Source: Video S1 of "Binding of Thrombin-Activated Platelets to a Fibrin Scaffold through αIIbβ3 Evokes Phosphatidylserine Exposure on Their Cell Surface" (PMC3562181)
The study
The authors add a clotting trigger to diluted platelet-rich plasma from healthy donors in glass-bottom dishes at 37°C, film it by confocal laser scanning microscopy, and test what controls the exposure of phosphatidylserine, a procoagulant lipid, on the platelet surface.

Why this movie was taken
It is a representative view of platelets and fibrin after thrombin stimulation, with no inhibitor mentioned. Thrombin converts plasma fibrinogen to fibrin; the study's standard dose is 1 U/ml, with 10 mM calcium chloride. One greyscale panel with an intensity bar at right; no fluorescence colours are visible. The view looks like transmitted light, but the caption does not name the channel. The paper's focal plane is about 3 µm above the dish bottom. The printed clock runs from 0:00:00 to 1:00:40 over 105 frames, about 35 s apart; whether zero is the moment of thrombin addition is not stated. Scale bar 10 µm.

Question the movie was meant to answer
How do thrombin-stimulated platelets and the surrounding fibrin look and behave over about an hour, and do they affect each other?

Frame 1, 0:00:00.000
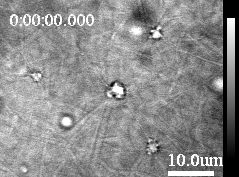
Thrombin has already acted on this plasma: platelets sit activated within a young fibrin mesh. Thrombin cleaves fibrinogen into fibrin, which polymerises into fibres, and it also signals through platelet PAR receptors, raising calcium, reorganising actin and switching integrin αIIbβ3 into its fibrin-binding form. In other clot studies, that integrin couples fibrin to the platelet's actomyosin, so platelets pull fibres inward and the mesh resists. Strongly stimulated platelets can also scramble their membrane and expose phosphatidylserine, on which clotting factors assemble to make more thrombin. The experiment asks whether cells and mesh change each other over an hour; without a visible label here, phosphatidylserine itself cannot be read.

Several platelets have a knobbly or spiky outline, as expected after shape change. The central body, about 4 µm across, is larger and lobed, so it could be one spread platelet or a tight cluster of a few. Faint straight fibres fan out below it, and others cross the field, so fibrin has polymerised by clock zero. The fan pointing at the central body suggests attachment and perhaps early tension, but a still frame cannot show pulling. The smooth, round bright bodies are probably platelets lying above or below the focal plane, so their roundness does not show that they are resting.

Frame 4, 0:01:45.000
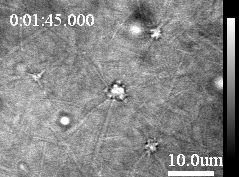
The activated platelets are still remodelling their surfaces, pushing out spiky processes while their links to fibrin become clearer. The small platelet left of the central body changes from a compact knob into a star with several pointed arms, mostly in the last 70 s. The central body's rim breaks up more gradually into short projections. Growth over tens of seconds fits filopodia, in which thrombin signalling drives actin into stiff bundles that bring integrins to new fibrin. Some spikes could instead be fibrin strands stuck to the membrane.

A straight strand toward the upper left of the central body is barely visible at first and distinct by 1:10, joining the fan below, so fibrin now radiates from this body on more than one side. Fibres may be thickening, or being aligned by platelet pulling, though a slight focus change could also sharpen them. The platelets barely shift position, so any tension is still largely balanced by the mesh.

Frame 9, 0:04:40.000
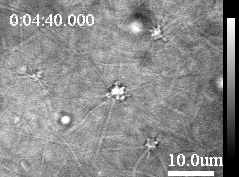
The platelets are building more links to fibrin, and the mesh is beginning to draw in around them. The lower-right platelet sits over two diverging strands that have been visible since 0:35 and stay in place, briefly pushes out an arm on its opposite side at 2:20, and has moved about 0.8 µm closer to the central body since the start. The central body gains fine strands on its left by 4:05, while its older ones persist. Persistent fibres converging on several separate cells make a chance crossing unlikely. Integrin-anchored filopodia are probably gathering and aligning fibrin; in labelled clots, filopodia extend along fibres and then shorten, reeling the fibre in (PMC5668372). Continued fibre thickening would also make the strands clearer.

The upper-right platelet grows from a compact star into a more branched one by about 3:30, and the left platelet's pointed arms give way to an irregular, knobbly outline with a strand trailing from it. The central body's rim now carries rounded knobs, perhaps retracting projections or small membrane blebs. The fibres themselves have converged by only one or two per cent, so contraction has started but is too small to notice at a glance.

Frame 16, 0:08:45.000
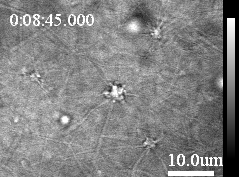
The platelets keep working on the fibrin around them, and their bodies now take on the directions of their attached strands. The left platelet goes from a knobbly clump to a drawn-out shape, aligned with a strand on its lower right that is clear from about 7:00. The lower-right platelet again extends an arm away from its fan at 5:15, holds it at about 2 µm or more from 6:25 to 8:10, and shows it thinner at 8:45. The central body broadens slightly and bears pointed projections on opposite sides. Filopodia probably anchor to fibrin through integrins, and actomyosin then pulls on several strands at once, although spreading alone could also widen the central body.

Its upper-left strand, straight until about 7:00, is bowed by 8:45. Uneven pulling, or slack as an attachment shifts, could cause this, though a different stretch of fibre entering focus might look similar. The lower-right platelet has crept another 0.4 µm toward the central body, and the fibre mesh has now shrunk by about 2% along the line between upper and lower platelets. The cells are therefore contracting the mesh slowly, with opposing fibres probably limiting how far each one moves.

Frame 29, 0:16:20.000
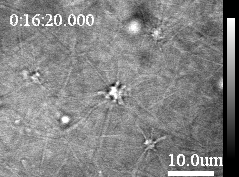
The platelets now maintain their contacts with fibrin through longer, more durable arms, while the mesh goes on tightening slowly. The lower-right platelet's arm, thin at 8:45, has extended again by 9:55 and persists to about 2.5 µm. The central body's left projection lengthens more gradually and has reached most of its length by 11:40. Such persistence suggests that actin-rich filopodia are stabilised where integrins grip fibrin, though part of each arm could be fibrin gathered onto the membrane.

The central body's upper-left strand is straight at 11:40, curved again from about 13:50 to 15:10, and straight at 16:20. Its load may rise and fall as the cell pulls and slips, but fibres drifting through focus could also explain it, so this one strand is weak evidence for tension. A strand from the lower-right platelet now points toward the central body, hinting that the two are linked through fibrin, although no continuous bridge is resolved. The left platelet draws back into a compact clump while keeping its lower-right strand, so its shape change is reversible.

The lower-right platelet has stopped approaching the central body, yet fibres across the field have moved inward by a little more, a total shrinkage of roughly 3% along one axis and under 1% along the other. The mesh is probably being reeled in by several cells that brace one another.

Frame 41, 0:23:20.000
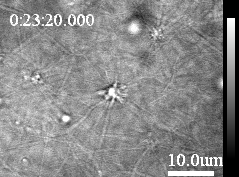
One platelet abruptly loses its dense body, and the fibrin it was holding springs back. The lower-right platelet keeps its bright body, arm and radiating strands until 22:10; at 22:45 only pale, lobed material remains, and by 23:20 that too is faint, although a strand still reaches the spot. Its neighbours stay sharp, so a field-wide focus change is unlikely. Nearby fibres move away from it by roughly 0.15 µm in the same minute, as expected if the cell had been pulling on them and its grip or contractile machinery failed. Because remains lie in place, sudden loss of dense contents or membrane integrity fits better than a slipped cell leaving the focal plane. In other work, platelets turning procoagulant under sustained high calcium activate calpain, which cuts cytoskeletal and integrin proteins (PMC7062866); whether that happens here is a guess.

The central body gathers into a rounder core with separate radiating arms by about 21:00, and its lower and lower-right fibres are clearer at 23:20. The upper-right platelet also becomes more finely rayed. Actomyosin may be drawing their contents inward while integrin-held arms stay anchored to fibrin, and the rest of the mesh keeps converging.

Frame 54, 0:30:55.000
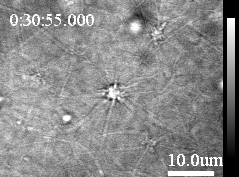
A second platelet collapses and again releases the fibrin around it. The left platelet is compact until 26:15, shrinks by 26:50 and is a small remnant with strands by 27:25, and surrounding fibres move outward from it by about 0.1 µm over the same minute. This was nearly as abrupt as the lower-right cell's loss, so the cell had probably been holding tension until it failed. The pale body beside it was there from the start and is a separate neighbour.

At the lower-right platelet's site, a pale ring about 2 µm across appears around 25:05 beside the point where fibres still meet, and it remains to 30:55. A swollen, emptied membrane attached next to the old junction would look like this; in other studies, procoagulant platelets become such balloons with a small residual cell body (PMC7062866). Without a membrane or lipid label, neither ballooning nor phosphatidylserine exposure can be confirmed.

The central body keeps its bright core, swaps its thick left projection for several finer ones, and gains clearer fibres on its right. The upper-right platelet shows thicker arms at 30:55, aligned with long strands. Actomyosin pulling through integrins probably gathers this fibrin, although a small focus change could also sharpen it. The surviving cells keep drawing the mesh inward overall.

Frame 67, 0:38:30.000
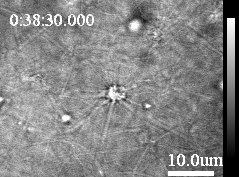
The platelets keep diverging: the central body holds its grip on fibrin while the upper-right platelet becomes the third to fade. The latter's thick arms come and go until about 35:00, then its body and long strands dim to a small bright centre by 38:30, and a faint ring begins to show beside it. This fade is more gradual than the two earlier collapses. Its neighbours stay sharp, so local loss of height or dense contents, perhaps with swelling of the membrane, is likelier than a field-wide focus shift.

The central body bulges on its right into rounded lobes, clearest from 37:20. Actomyosin may be squeezing out blebs, though an attached platelet spreading would look similar. Its lower fibres persist and the mesh around it continues to creep inward, so it is probably still pulling. At the lower-right platelet's site the pale ring remains beside the meeting point of its fibres, so the mesh keeps the pattern of a cell that has collapsed.

A small body wanders in from the right, covering about 11 µm between 33:15 and 35:00, then moving back and forth. It is probably an unattached platelet or fragment, suggesting that the mesh still has micrometre-wide gaps.

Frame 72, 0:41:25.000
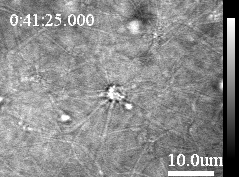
The anchored platelets largely keep their fibrin contacts while loose bodies explore the gaps between fibres, and one of these now reaches the central body. The wanderer changes direction repeatedly, moving about 1 to 4 µm between frames, then lies against the central body's lower-right rim at 41:25. Such reversals fit Brownian motion, probably hindered by the mesh, better than steady pulling along a fibre. It may be an unattached platelet or fragment meeting integrins or fibrin there, but one frame cannot distinguish adhesion from a chance encounter. A second small body appears briefly above it at 40:50, so identities between frames are not certain.

The central body keeps its core, right-hand lobes and lower fibres, so the lobes are not fleeting blebs. The upper-right platelet still shows a small bright centre with fine strands, suggesting that it, or a remnant, remains attached. The mesh hardly moves in these three minutes; the small inward creep continues, with no sudden release.

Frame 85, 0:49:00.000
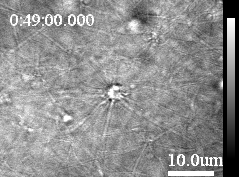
The central body appears to capture a loose body while it goes on holding fibrin on several sides. By 42:00 the lower-right rim is clear and a similar bright, round body lies just off the upper-right side; at 42:35 it touches the central body there and then stays, first as a round knob and by about 48:25 as a flatter bright cap. A visiting platelet adhering through integrins and fibrin, then spreading, would explain this. It is probably the earlier wanderer, but the step between frames is large and another small body is seen near the field's right edge at 43:10, so identity is not certain.

The core looks rounder by 49:00, with narrow projections on the right and fine strands fanning from its upper side; the lower strands remain and a bundle at its lower right is clearer. Actomyosin is probably drawing the lobes inward while integrin-held arms stay on fibrin, though a slight focus shift could also sharpen the rays.

Between 46:05 and 46:40 the left half of the mesh jumps toward the central body by about 0.2 µm relative to the right half, fanning away from the field's left edge, where a bright body disappears by 47:15. A platelet at the edge probably lost its hold and freed the fibres it had been pulling. The faded left and upper-right platelets remain as rayed patches with pale, round outlines beside them, and the pale ring persists at the lower-right site.

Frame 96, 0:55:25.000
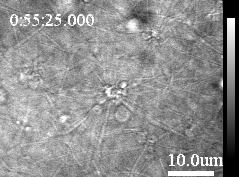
The central body fails suddenly, the mesh recoils from it, and a pale sphere then grows beside it. Its core persists through 51:20, breaks into lobes at 51:55 and is an open cluster by 52:30. In those 70 seconds the fibres on its left and right move apart by about 0.7 µm, and fibres spread away from it across most of the field. This is the strongest sign that the central body had been under contractile load: the stored tension is let go when its compact form is lost. Cytoskeletal breakdown or weakened integrin grip could each release it. The upper-right knob, perhaps the attached visitor, stays bright and shifts about, so it behaves like a separate cell.

A faint ring about 2 µm across appears below the core around 53:05, and by 55:25 it is a pale, thin-rimmed sphere about 3 µm across, some 5 µm from the core. Growth and outward movement straight after the collapse suggest membrane ballooning, probably by water entry through a weakened cortex, although a separate swollen platelet coming into focus could look similar. In other studies, such ballooning accompanies sustained high calcium and phosphatidylserine exposure (PMC7062866), but neither is measured here.

Fibres still converge on the remains, so some anchorage outlasts the loss of tension. Pale rings also lie beside the upper-right remnant and the lower-right fibre junction, so the sphere is not unique to the central body.

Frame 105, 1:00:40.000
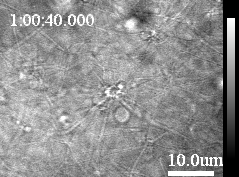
The balloon beside the central body has stopped enlarging: it stays about 3 µm wide with a thin, complete rim to the end, so inflation has probably reached a balance with membrane tension. It also keeps its place about 5 µm from the core, unlike a freely diffusing body, which suggests that it is tethered or trapped by fibrin. No connecting neck is visible, so a separate swollen platelet remains possible.

The central body's remains settle into a ring of bright knobs around a paler centre, perhaps a fragmented or hollowed cell. Its lower fibres still converge there, with the lower-right bundle especially distinct. The mesh no longer draws inward: after the recoil, fibres across the field stay almost where they were released, so the main source of pull has gone. At the lower-right platelet's site, a pale disc still lies beside crossing fibres, and similar pale outlines remain beside the left and upper-right remnants. Fibrin junctions can therefore outlast the cells that organised them, with swollen remnants perhaps still attached.

Over the hour, platelets slowly tightened the fibrin and released it as they failed, while fibres anchored them in place. Whether phosphatidylserine exposure accompanies this cannot be read here.

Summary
Thrombin activates platelets and converts fibrinogen to fibrin. In other clot studies, integrin αIIbβ3 then links fibrin to platelet actomyosin, and filopodia reel in fibres (PMC5668372). Here, platelets are already knobbly or spiky within a young mesh at 0:00. They remodel their projections over the first minutes, and by 8:45 several are hubs of converging fibres. The lower-right platelet moves about 1.2 µm closer to the central body by then. The mesh converges slowly, by about 6% along one axis and 2 to 3% along the other by 45 minutes.

The cells then fail one by one. The lower-right platelet loses its dense body at 22:45 and the left one around 26:50, each within about a minute; the upper-right one fades gradually by 38:30. The central body, one platelet or a small cluster, gains a loose body on its rim from 42:35, then breaks open at 51:55 to 52:30. Fibres recoil from the lower-right, left and central bodies as they collapse. Pale rings or spheres, probably swollen membranes, later lie beside all four sites, the clearest next to the central body from about 53:05. Many fibres still converge on the remains.

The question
The movie answers much of it. Spiky cells become centres of radiating fibres (0:00, 8:45, 30:55), and the mesh tightens, so platelets and fibrin move together. The recoil when cells collapse, most clearly the 0.7 µm separation of fibres on either side of the central body at 51:20 to 52:30, shows that the mesh was under tension that depended on those bodies. Fibrin in turn probably restrains the cells, which shift by only about a micrometre. Actomyosin and integrins as the agents are inferred from other work, and force is not measured. Without a comparison lacking fibrin or platelet contractility, it cannot be said whether fibrin causes the cells to fail. Phosphatidylserine exposure, and any effect of fibrin on it, cannot be read here.

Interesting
1. Collapse and mesh recoil coincide at three bodies (22:45, 26:50, 52:30), and a fourth recoil at 46:40 fans from a body lost at the field's edge. Confidence is high for the central recoil, moderate for the smaller ones. Platelets may stop pulling as they turn procoagulant, because calpain can then disable integrin and cytoskeletal proteins (PMC7062866); or excessive tension may itself trigger failure. A calcium reporter and annexin V with labelled fibrin, with myosin or calpain inhibited, would show which comes first.

2. Pale spheres follow platelet failure: about 3 µm wide beside the central body and stable after 55:25, about 2 µm at the lower-right site from 25:05, and fainter outlines at the left and upper-right sites. Recurrence makes ballooning of the local cell likelier than a chance passer-by, with moderate confidence; no neck is visible. Membrane dye and lactadherin in three-dimensional imaging would test this.

3. Fibrin junctions outlast recognisable platelets, most clearly at the lower-right site (25:05 to 1:00:40). Cross-linked fibrin may keep the pattern of earlier pulling, or the swollen remnant may hold it. Persistence is fairly certain; its cause is not. Late integrin blockade after a cell has collapsed would separate these.

